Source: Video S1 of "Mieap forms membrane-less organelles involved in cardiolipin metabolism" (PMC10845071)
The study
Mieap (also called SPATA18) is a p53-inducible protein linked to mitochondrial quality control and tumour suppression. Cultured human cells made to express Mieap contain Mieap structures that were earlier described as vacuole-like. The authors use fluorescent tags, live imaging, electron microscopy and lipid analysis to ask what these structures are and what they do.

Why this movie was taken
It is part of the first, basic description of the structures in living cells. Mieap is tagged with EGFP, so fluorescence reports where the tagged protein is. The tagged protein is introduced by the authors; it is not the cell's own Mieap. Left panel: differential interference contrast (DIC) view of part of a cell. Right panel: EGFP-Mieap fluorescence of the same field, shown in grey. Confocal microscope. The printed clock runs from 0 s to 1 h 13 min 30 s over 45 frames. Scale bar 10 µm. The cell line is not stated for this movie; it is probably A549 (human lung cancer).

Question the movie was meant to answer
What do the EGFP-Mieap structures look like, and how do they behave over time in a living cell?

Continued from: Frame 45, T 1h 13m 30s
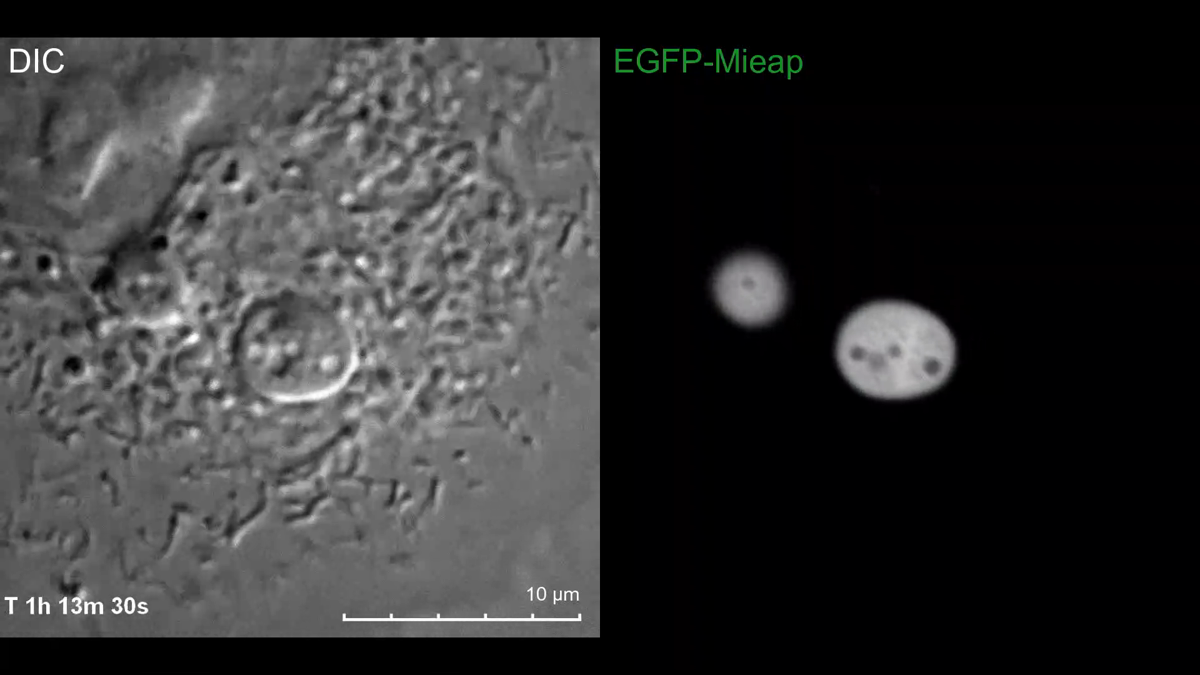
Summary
EGFP-Mieap gathers in a few compact, micrometre-sized bodies near the nucleus, each filled with Mieap except for small round pockets. Three bodies are present at 0 s. By 4 min 30 s the smallest presses against its neighbour, between about 6 and 9 min a neck forms, and by 13 min 30 s it is about 2.2 µm wide. The neck then fills in slowly, giving a pear shape at 40 min 30 s, an egg shape near 51 min and a blunt oval of about 5.1 by 4.2 µm by 1 h 10 min. The elongation decays smoothly with a time constant of about 40 min, and no clear arrest is detectable by the end. Surface tension working against a very viscous interior probably drives this course. A Mieap-rich seam, under about 10% brighter than its surroundings, marks the old junction from 13 min 30 s to the last frame, paling only briefly with focus near 39 min. Pockets turn with the body but never visibly merge or cross the seam. The third body stays separate near the nucleus; its later shrinkage and dimming come with blur, so it probably leaves focus. Mitochondria-like threads rearrange within minutes throughout.

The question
The movie answers the question partly. It clearly shows what the structures look like: rounded bodies filled with Mieap, containing Mieap-poor pockets that match DIC spots (0 s). Mieap therefore does not simply outline an empty vacuole, whereas earlier antibody staining placed it around the edge of the vacuole-like structures [PMC3022033]. It also shows their behaviour: they persist for over an hour, drift and turn, and two coalesce and partly round up (6 min to 1 h), as a viscous condensate would. It does not settle their physical nature. One fusion, no visible internal mixing and a lasting seam also allow a viscoelastic interior or a bounding membrane; the final oval alone does not argue for a gel, because rounding may be unfinished. This movie cannot show the pockets' content, the bodies' function or whether untagged Mieap behaves alike. Other movies of the study show the cardiolipin enzymes TAMM41 and CRLS1 concentrated in Mieap-poor pockets, and TAMM41 also outlining bodies.

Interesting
1. A Mieap-rich seam appears as the outlines merge and lasts the hour. It may be a trapped surface layer, perhaps lipid, membrane or denser Mieap. Free edges show no matching bright rim, so a Mieap-rich coat on every body is not directly supported. I am fairly sure of the seam, unsure of its nature. Correlative electron microscopy and lipid or membrane markers at a fresh junction would test this.

2. The contents move without stirring. The nearest large pockets across the seam close from about 2.9 to 1.7 µm after the neck forms, while the main cluster within the large lobe shrinks only from about 1.9 to 1.6 µm. The junction region therefore yields, but slowly: four reconstituted condensates with 3 µm radius fused in about 0.03 to 1.8 s [PMC8514506], over a thousand times faster. That study found that viscoelasticity as well as viscosity sets fusion time, so timing alone cannot give the viscosity. Confidence is moderate, since focus shifts hide some pockets. Photobleaching half a body, with pocket tracking in 3D, would measure internal mobility.

3. Coalescence appears to conserve volume: spheres of about 4.0 and 2.9 µm would together nearly equal the final oval, if it is circular in its unseen cross-section. Material would then be neither lost nor added detectably, and the fused body would be a stable store rather than one being consumed. Confidence is low to moderate from a single plane. Volumetric imaging of many fusions, also at lower Mieap expression, would test it.

